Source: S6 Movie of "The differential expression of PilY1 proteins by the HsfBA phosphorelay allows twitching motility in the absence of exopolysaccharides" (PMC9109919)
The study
M. xanthus has two motility systems: gliding, which needs CglB, and twitching, in which polar type IV pili extend, bind exopolysaccharide (EPS) and retract. The authors use a genetic screen, starting from cells that lack EPS and gliding, to study the genes behind EPS and pilus function.

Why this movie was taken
It is one of a set comparing mini colonies of the parent strain and of mutants derived from it. Here the cells are ΔepsW ΩcglB (no EPS regulator EpsW, no gliding protein CglB) and also carry pilW1*, a point mutation in a minor pilin gene (V287G). Single panel, greyscale transmitted light, no fluorescent marker; cells on a 1% CYE agarose pad at room temperature, 40x objective. One frame every 30 s, 63 frames; the printed clock (read as min:s) runs from 00:00 to 31:00. Scale bar 5 µm.

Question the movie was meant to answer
How do cells of this strain behave at the edge of a mini colony over about half an hour, and does the position or shape of the edge change?

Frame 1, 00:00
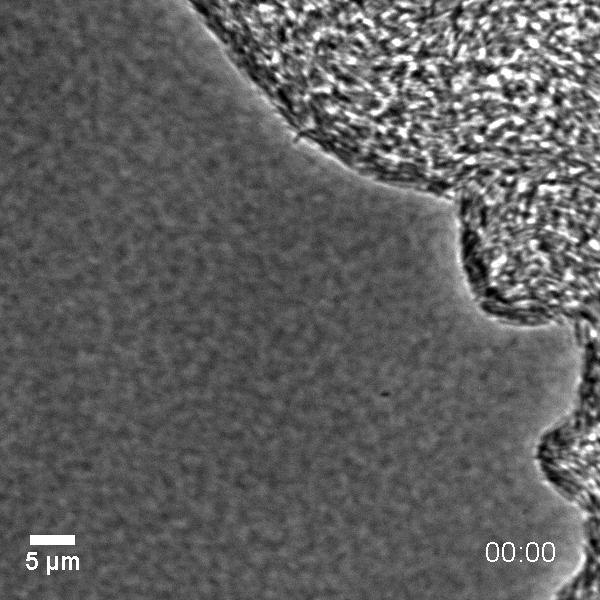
This is the margin of a mini colony of *M. xanthus*, long flexible rods crowded together on agar. In wild type, two machines move these cells. Gliding uses trans-envelope adhesion complexes that need CglB. Twitching uses type IV pili at the leading pole, which extend, attach and retract to pull the cell forward, usually in groups. In other work, minor pilins and PilY1 form a complex that primes pilus assembly and sits at the tip, while EPS is thought to give pili something to bind and to stimulate retraction. With CglB disrupted, active movement here should depend on pili. With EpsW missing, those pili should have little or no EPS to work with. The movie asks whether a minor pilin altered by pilW1* (V287G) changes how such cells behave.

At the start the cells form a cohesive, probably multilayered mass with a sharp, lobed boundary. Many rods at the rim lie along the boundary rather than pointing outward, and one short pole or cell end pokes out. No cells are evident on the bare agar, so none has clearly left the group. The lobes could come from pilus-driven group advance, growth, or spotting and drying. One frame cannot separate these, or show whether pili are active.

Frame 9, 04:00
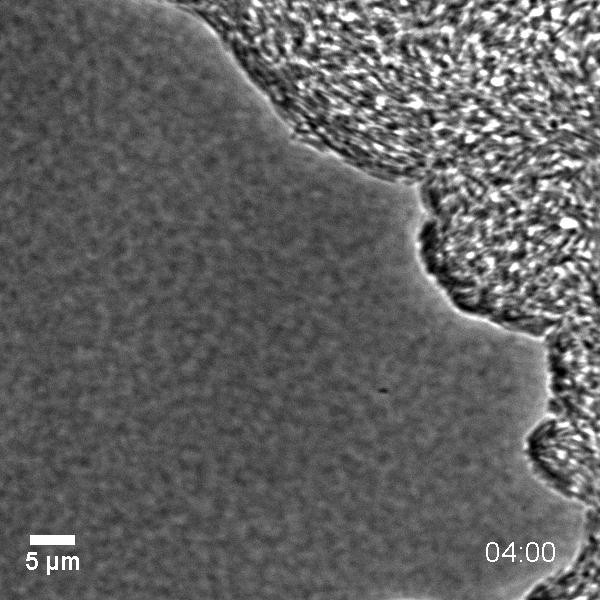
The colony is spreading outward as cohesive groups, and only in places. The middle lobe has pushed its side about 4 to 5 µm onto bare agar in 4 minutes, roughly 1 µm/min. The stretch below it advanced almost as far, while the small lobe gained only about 1 µm. Much of the upper margin barely moved, apart from a new bulge at its far end. A fixed speck on the agar argues against stage drift.

Cells inside the mass keep changing arrangement between frames, so they are probably moving. This lobe-by-lobe advance seems too fast and uneven for local growth alone, since *M. xanthus* needs hours to double. With gliding removed, pilus-driven pulling among neighbours is the likely engine, perhaps with altered pili that need little EPS. Passive spreading of the wet colony remains possible. No cell has visibly separated, so the cells still hold together, or are held by the liquid film, despite the *epsW* deletion.

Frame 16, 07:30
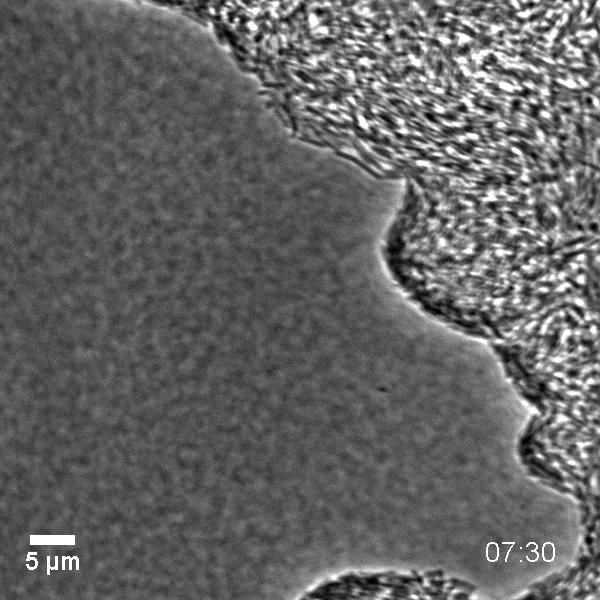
The cells are still advancing as cohesive groups, and the middle lobe has kept its pace. Its tip moved out about 4 µm in 3.5 minutes, again roughly 1 µm/min, in small steps from frame to frame. The recess below it filled by up to about 6 µm, so the middle and small lobes are starting to merge into one front, while the small lobe's own tip gained only about 1 µm. Another group, probably a lobe of the same colony, has pushed into view from below at a similar speed.

The upper margin held its position, but single rods lying along it are now easier to see, perhaps because the rim has thinned there. Steady advance beside a stationary edge fits active, locally coordinated cells better than a settling drop, though uneven wetting could contribute. Pilus retraction against neighbours remains the likely engine, but pili are not visible. No cell has clearly left a group.

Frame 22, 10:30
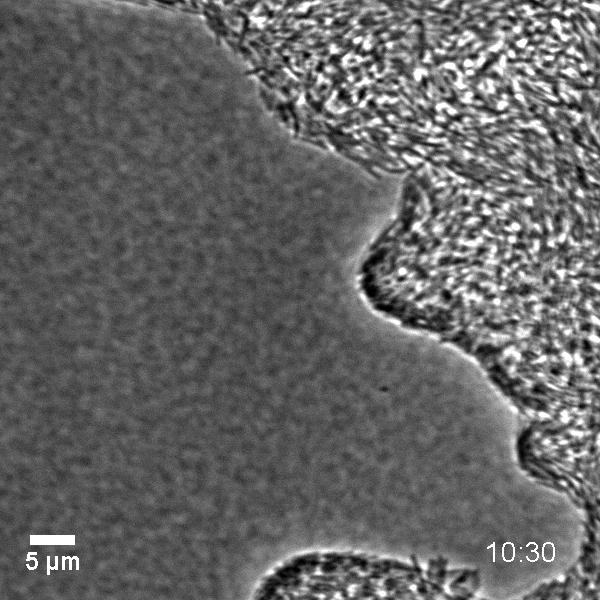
The middle lobe is still advancing as one cohesive group, but it is now steering. Its upper flank stays put against the stationary margin while the tip and lower flank swing toward the lower group, covering about 4 µm in 3 minutes, so its pace is little changed. The recess beside the small lobe has almost filled although that lobe's own tip has stalled, which supports the merging noted earlier. The lower group has widened by several micrometres.

Along the lower group's trailing flank, the short rods that already stuck out at 07:30 are now more exposed, standing across the rim beside a smooth front in which rods lie along the edge. They remain attached, so this is loose packing behind the front rather than escape.

A lobe that turns while its neighbours stall suggests locally aligned cells pulling on one another, probably by pilus retraction, though surface tension could also shape its smooth rim. The frames cannot show whether *pilW1\ permits this without normal EPS, because neither pili nor EPS is visible.

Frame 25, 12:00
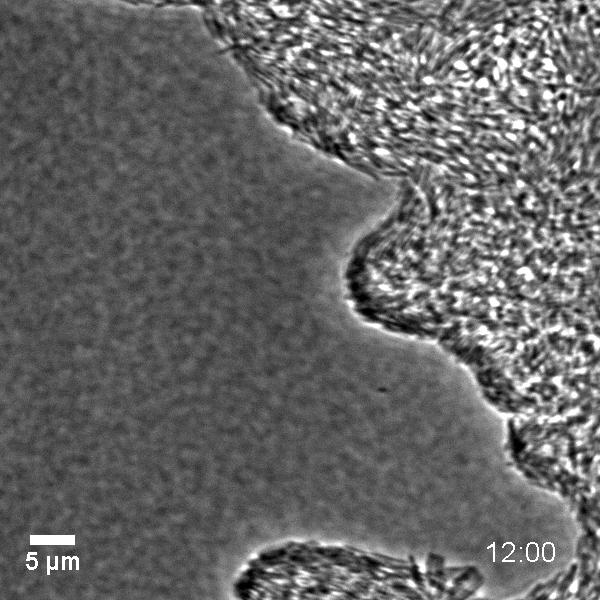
The middle lobe is still being driven outward as one group at about 1 µm/min, its tip gaining roughly 1.5 µm in 1.5 minutes. It now heads almost straight out, so the turn toward the lower group described at 10:30 was temporary rather than sustained steering. The small lobe, which had stalled, has gained about 1 µm, so its pause was reversible too.

The lower group is the fastest: its rounded end advanced about 2.5 µm, and many cells behind it now lie roughly along its length. Aligned rods could add their pulling forces along one axis, probably through pilus retraction, though flow into a lengthening lobe could also align them. The rods projecting from its flank have barely moved, so loosening at the rim has not led to escape.

At the neck of the middle lobe, a few rods curve between the upper mass and the lobe, showing that the two remain connected. One rod now projects from the upper margin but stays attached.

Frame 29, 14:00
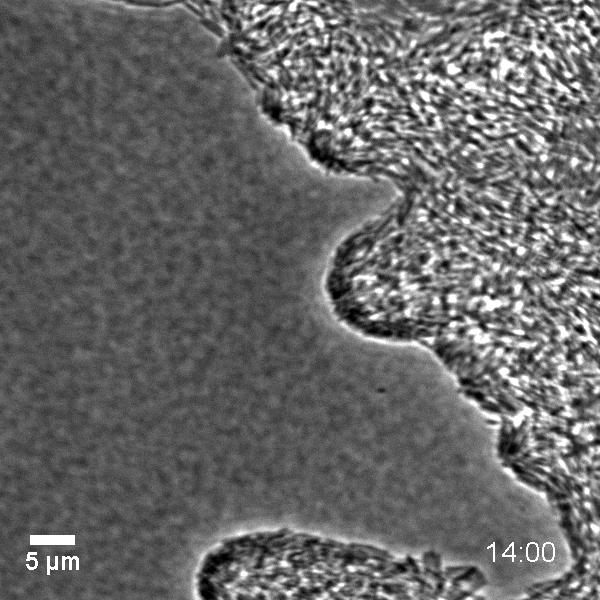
The colony's spreading is broadening: two groups keep advancing, and part of the upper margin that had been stationary now moves too. The lower group is again fastest, its rounded end gaining about 4 µm in 2 minutes, against roughly 2 µm for the middle lobe and 1 µm for the small one. The rods projecting from the lower group's flank stay almost where they were while its front moves on, so these edge cells are not carried along with the front.

Just above the neck, the upper margin bulges out by about 1.5 µm, and farther up, loosely packed rods now lie along the edge. That recruitment suggests quiet rim cells can join a moving group, probably through pilus pulling on neighbours, although local wetting could also release an edge.

At the neck, the curved rods seen earlier gave way to a stream of rods running continuously between upper mass and lobe, so cells there have realigned. Still, no cell has clearly left.

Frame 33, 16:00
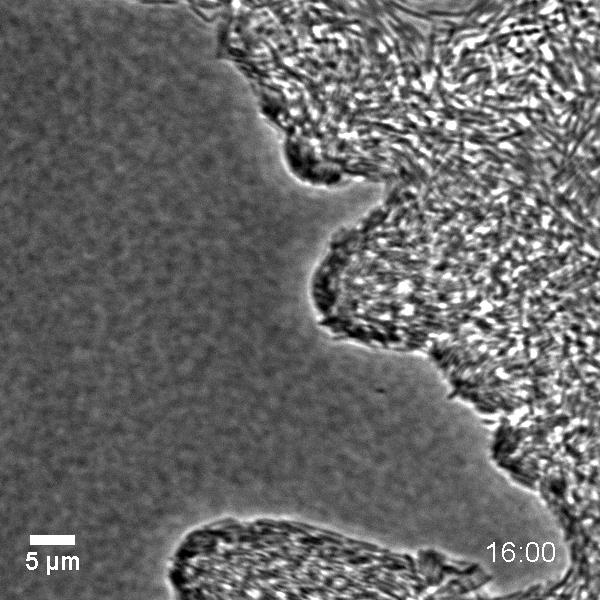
The stretch of rim above the neck, recruited in the last interval, has become a new lobe, so the colony is now spreading by an additional group. Its flank moved out up to about 2.7 µm in 2 minutes, more than the middle lobe's roughly 2 µm and close to the 3 µm gained by the lower group's rounded end. Farther up, the margin moved much less.

At the neck, rods first bunched across the recess, then this bundle broke up as the recess filled by nearly 2 µm. Cells there exchange positions within about a minute, so the connection is a changing contact rather than a fixed bridge. The middle lobe's smooth rim has become stepped as cells shift unevenly, yet none detaches.

Well behind the margin, longer rods are easier to distinguish and curve around a small, apparently cell-free gap. Cells may be thinning out there as they redistribute, which would favour movement over growth, though a focus change could contribute. Pilus pulling between neighbours remains the probable, unseen cause.

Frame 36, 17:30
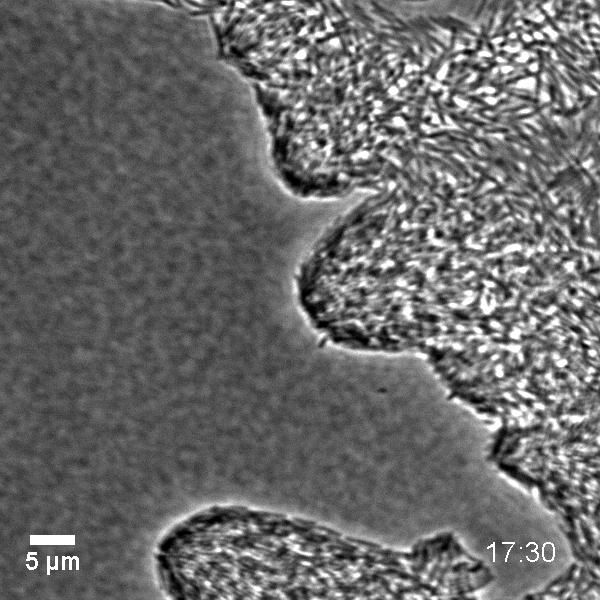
The colony keeps spreading as linked groups, and the new upper lobe is now a full participant: it rounded up and moved out about 1.9 µm in 1.5 minutes, matching the middle lobe's roughly 2 µm. The cleft between them is narrowing as both advance. The lower group holds its pace but spreads its effort sideways: its foremost edge gained about 1.7 µm while its shoulder toward the middle lobe gained about 2.4 µm. The small lobe has stalled again.

Behind the neck, rods lined up into a stream arcing toward the cleft, then partly lost that order within a minute. Such brief alignment suggests that cells rearrange actively behind the lobes and may supply them, probably through pilus pulling on neighbours, although flow could also align rods.

The rods projecting from the lower group's flank, which had been nearly static, have now drawn together with neighbours into a compact bulge more than 2 µm farther out. Loosened cells are therefore regrouping instead of leaving, so cohesion persists despite the *epsW* deletion.

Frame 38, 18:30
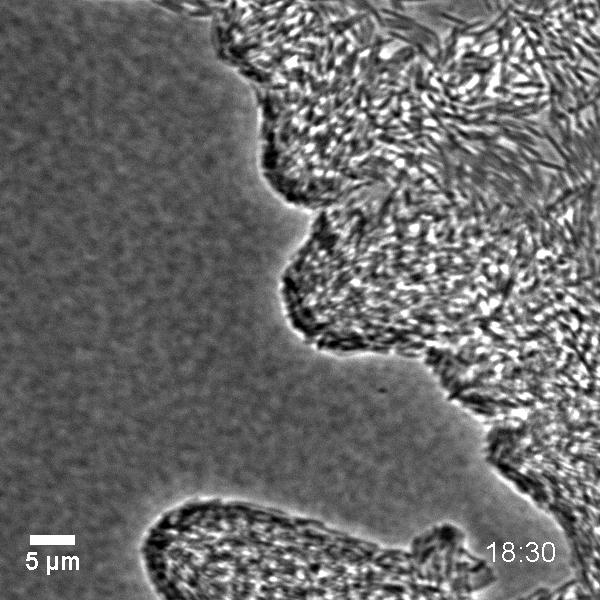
The two neighbouring lobes are fusing, so the colony now advances there as a broader front. The cleft between the upper and middle lobes closed from its inner end outward, by about 7 µm in one minute, several times faster than either lobe moved. Converging flanks explain that speed: like a zipper, they meet progressively, and rods bridge the closed cleft. Cells that touch probably adhere or pull on one another with pili, though capillary forces in a shared liquid film could also close a narrow gap.

The middle lobe gained nearly 2 µm, faster than its usual pace, and the lower group kept up at about 1.8 µm. The upper lobe gained about 1 µm.

Behind the upper lobe, rods separate into loose, aligned bundles with widening gaps. This strengthens the idea that advancing groups draw cells from the interior rather than growing. No cell has clearly left, and nothing shows the pili directly.

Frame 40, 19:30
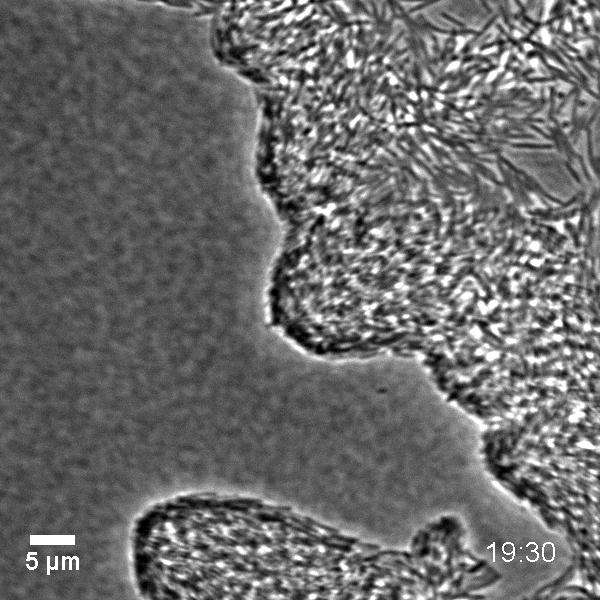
The two fused lobes are consolidating into one front while the colony behind them thins. The remaining notch between them filled by about 3 µm in one minute, slower than the initial zipping but still faster than either lobe's own advance. Cells now pack across the junction, so the contact has held. The middle lobe gained about 1.5 µm and the lower group's end about 1.3 µm, whereas the upper lobe barely moved outward. Its cells may be filling the notch instead, though a liquid film rounding off a concave edge could do the same.

Behind the front, rods have drawn apart into a sparse layer, with a nearly cell-free gap several micrometres wide crossed or lined by single rods and small bundles. Growth alone would not empty this area, so cells are being redistributed, probably by pilus-dependent pulling within groups. Rods become separate there, yet at the outer edge none leaves the group, and the flank bulge on the lower group remains attached.

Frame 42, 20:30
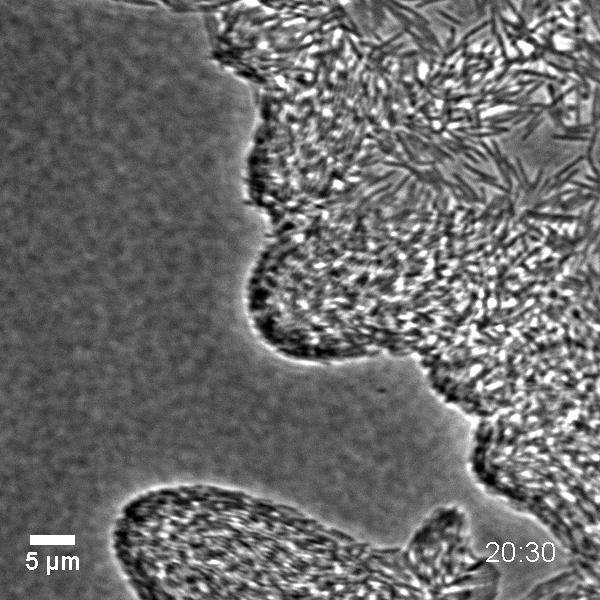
The colony is speeding up at its leading groups while the cells thin out behind them. In one minute the middle lobe and the lower group's end each gained about 2.3 µm, roughly double the middle lobe's usual pace, and the stalled upper lobe resumed at just over 1 µm. The notch between the fused lobes stopped filling and instead moved out with them at a similar depth, so fusion has joined their bases without smoothing the front. A liquid film rounding off the edge would probably have kept filling it, which weakens that explanation.

Just behind this junction, the dense layer has opened into sparse rods that fan out with one end toward the middle lobe's packed rear. They may be cells being drawn in by pilus retraction, or cells left behind as the lobe moves away. Either way, this supports redistribution over growth.

The small lobe gained about 1 µm, as did the lower group's flank bulge, where rods now lie side by side. No cell has clearly left at the outer edge.

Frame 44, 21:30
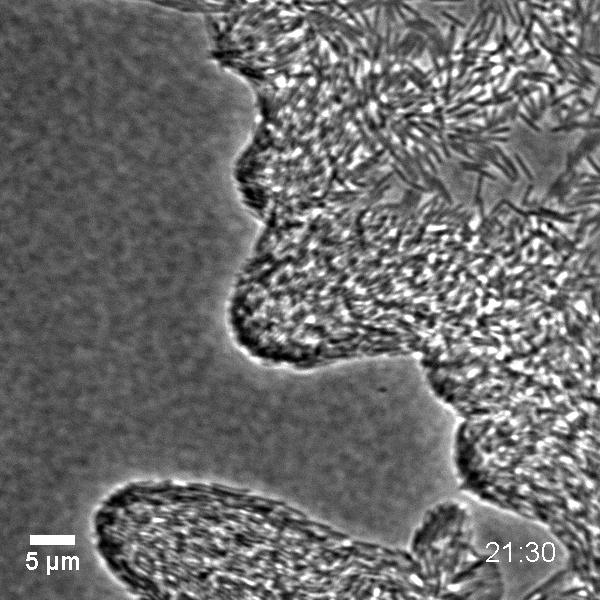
The leading groups keep up most of their recent speed, with the middle lobe gaining about 2 µm in this minute, the lower group's end about 2 µm and the small lobe about 1.7 µm. The notch between the fused lobes moved out less than 1 µm, so it is deepening and the joined groups still advance separately. The upper lobe gained just over 1 µm at its tip while its upper shoulder stayed put, making it narrower.

Along the middle lobe's lower flank, rods now lie parallel to its length, as in the lower group. Such alignment could let cells pull along a shared axis, probably with pili, although stretching of the lobe could also produce it.

Behind the junction, the fan of sparse rods shrank and then largely gave way to packed cells, leaving a small gap. This slightly favours cells joining the lobe over being left behind, though individual rods cannot be followed. The lower group's flank bulge barely moved, and no cell has clearly left at the outer edge.

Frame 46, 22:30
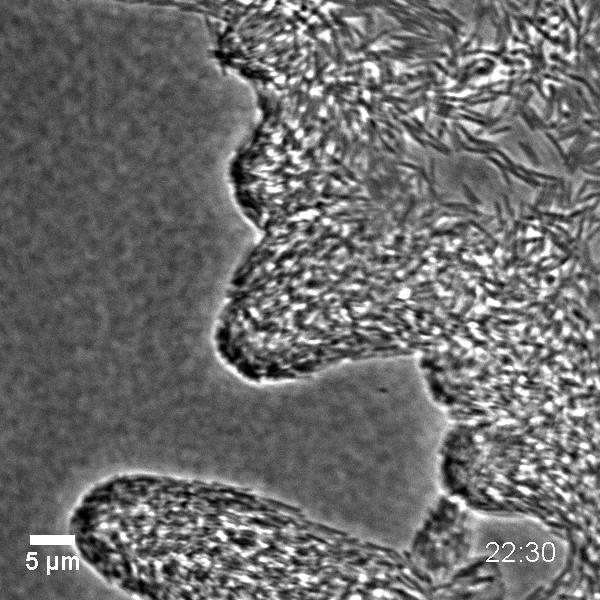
Two groups of the colony have now come into contact: the small lobe gained about 1.7 µm in one minute and closed the narrow gap to the lower group's flank bulge, leaving a pocket of bare agar behind. The bulge itself hardly moved, so the lobe did the approaching. A bright seam remains, so whether cells adhere or pull across it with pili is uncertain.

The lower group's end still leads at about 2.6 µm. The middle lobe's tip moved about 2 µm obliquely, again toward the lower group, while its upper flank stayed nearly still. Many of its rods now slant toward that tip, consistent with neighbours pulling along a shared axis. The upper lobe gained only about 0.5 µm.

Behind it, the packed layer has thinned again and the interior gap has widened toward the lobe, with rods lined up end to end along its border. The filling noted at 21:30 was therefore brief, and net redistribution toward the front continues.

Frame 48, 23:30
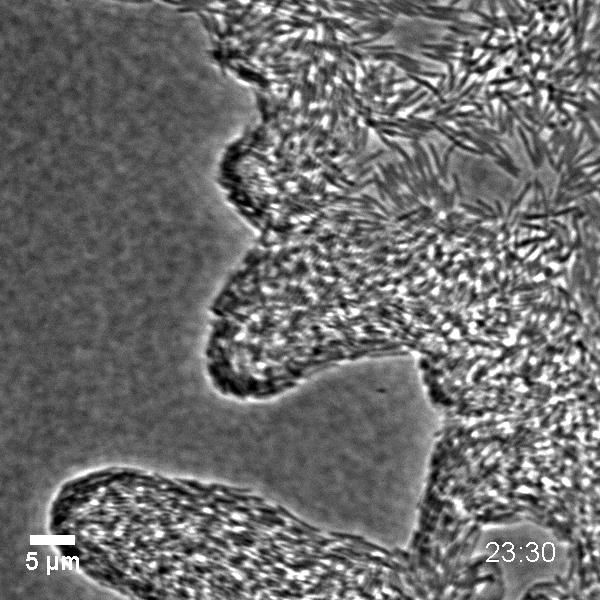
The small lobe and the lower group's flank bulge have fused, so the seam left uncertain at 22:30 was only a brief stage of contact. Within 30 seconds packed cells spanned it, and the notch filled by about 2 µm into one nearly straight front, while the bulge's base stayed put. Cells on both sides probably mix and pull on one another with pili, though a shared liquid film could straighten the edge. The agar pocket behind remains open, so the liquid does not simply fill every gap.

The lower group's end and the middle lobe each gained just over 2 µm, with the middle lobe still bending toward the lower group. The upper lobe's tip kept its slower pace, just under 1 µm, while its upper shoulder rounded out somewhat farther.

Behind the upper lobe, rods now fan side by side into the interior gap, narrowing it, while another gap opens farther up. Interior cells therefore rearrange both ways, and the net forward redistribution I inferred is less certain. No cell has clearly left.

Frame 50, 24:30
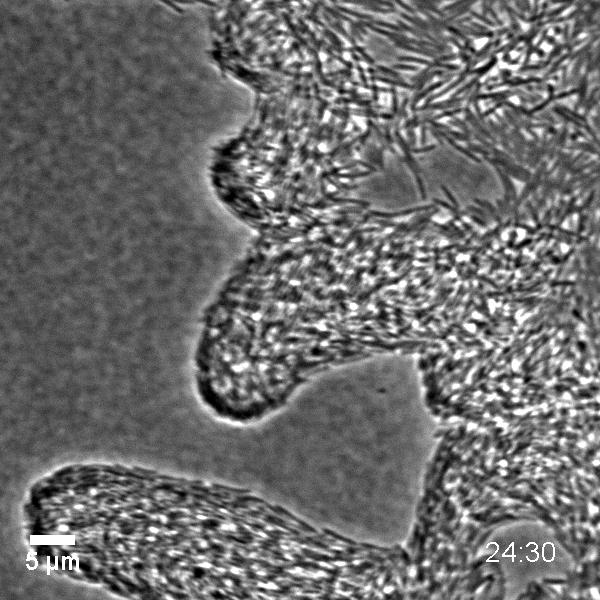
The leading groups keep lengthening while the colony behind the upper lobe thins again. The lower group's end gained nearly 3 µm in one minute, with its upper flank almost fixed and its rods lying largely along its length, so cells probably feed the tip rather than widen the group. The middle lobe moved about 3 µm, mostly toward the lower group; the upper lobe gained about 1 µm.

The rods that fanned into the interior gap were gone within 30 seconds, leaving a nearly bare space about 15 µm long, crossed by only one or two rods. That filling was therefore transient, and net forward redistribution regains support. Local emptying within 30 seconds suggests active, probably pilus-driven regrouping, although a retracting liquid film could also sweep cells aside.

The fused small-lobe front has stalled, yet the agar pocket behind it persists. A few rods at the far upper margin look separate from the rim, but their connections may lie outside the field, so escape is unproven.

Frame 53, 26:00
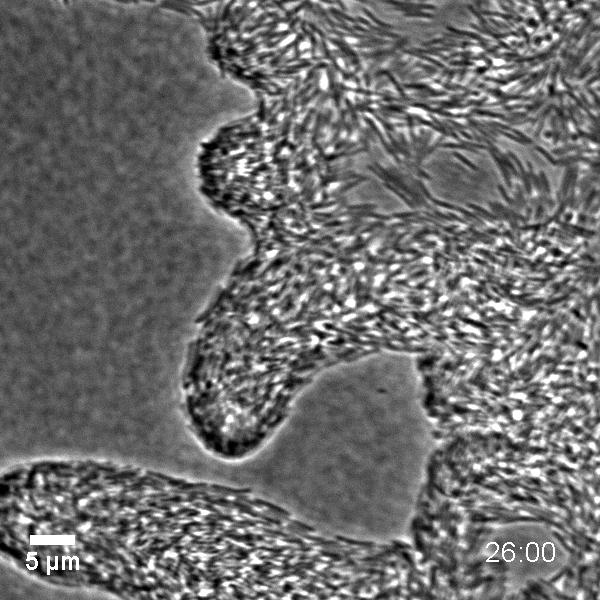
The middle lobe keeps driving toward the lower group at about the same fast pace, its tip gaining about 4 µm in 1.5 minutes and shrinking the bare agar between them from roughly 7 to 3 µm. Its outer flank is slowing at the same time, so nearly all its advance is now at the tip. The lower group's flank hardly shifts sideways, so the lobe does the approaching, as the small lobe did earlier. Cells probably supply this tip by pulling on neighbours with pili; whether they sense the other group is unknown. The lower group's end advanced at least 2.5 µm and has left the field.

The upper lobe gained about 1.5 µm while the notch below it stayed behind, so the joined lobes still advance separately.

Behind them, rods re-entered the nearly bare space as a side-by-side raft that splits it in two. Emptying and refilling therefore alternate, which fits active regrouping better than steady drainage toward the front. At the far upper margin, the seemingly separate rods now form a strand continuous with the rim, weakening the possibility of escape raised at 24:30.

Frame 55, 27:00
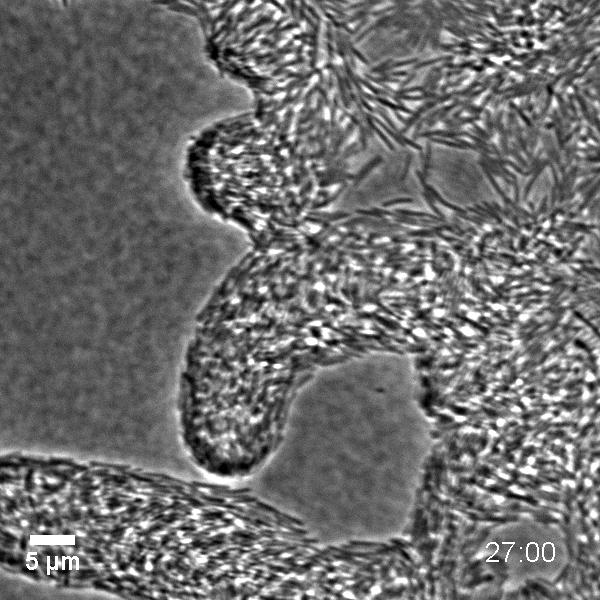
The middle lobe has almost reached the lower group: its tip gained about 2 µm in one minute and cut the bare agar between them from about 3 to 1 µm. The lower group's flank stays nearly in place there, with its edge rods lying parallel to the rim instead of reaching toward the lobe. A bright seam still separates them, so contact is not established and pulling between the two groups cannot be claimed. The tip kept a steady pace rather than jumping across the gap, so cells within the lobe, probably through pilus retraction, still seem to drive it more than capillary attraction.

The upper lobe moved out about 1.5 µm while the notch below it stayed fixed.

Behind them, the raft that split the interior space largely dispersed within 30 seconds, and by 27:00 only a thin strand and a few single rods remain there. The regrouping thus continues, and rods do become isolated inside the colony, although none clearly leaves its outer edge.

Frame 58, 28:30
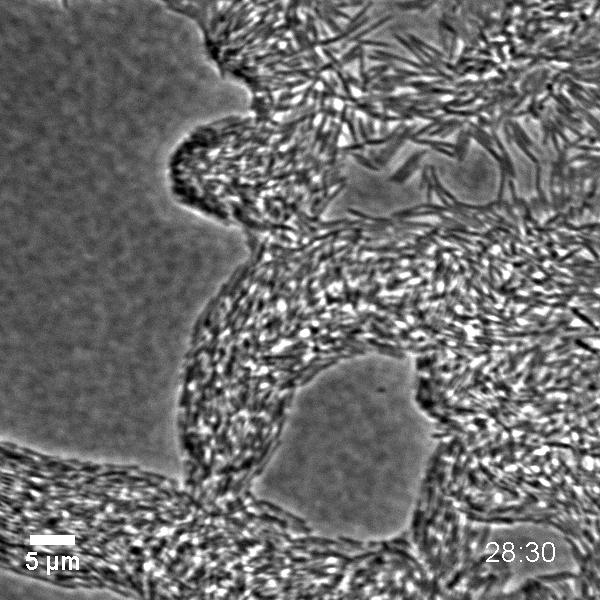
The middle lobe has joined the lower group, so three groups that set out separately now enclose a closed pocket of bare agar. Only a thin bright seam divided the two groups at 27:30. By 28:00 packed cells spanned it, and by 28:30 the bridge was about 7 µm wide. The cells probably adhere and pull on one another with pili once in reach, though merging liquid films could start the union. The pocket stays open, and many rods in the lobe lie along its length toward the junction. As in the earlier fusions, meeting groups merge within about a minute despite the *epsW* deletion.

The upper lobe keeps advancing, nearly 2 µm in 1.5 minutes, while the notch below it stays almost fixed.

Behind it, more rods re-entered the gap from above. A small side-by-side raft, largely apart from its neighbours, barely moved in the last 30 seconds. That would fit pilus movement depending on neighbours, but the interval is short. No cell has clearly left the outer edge.

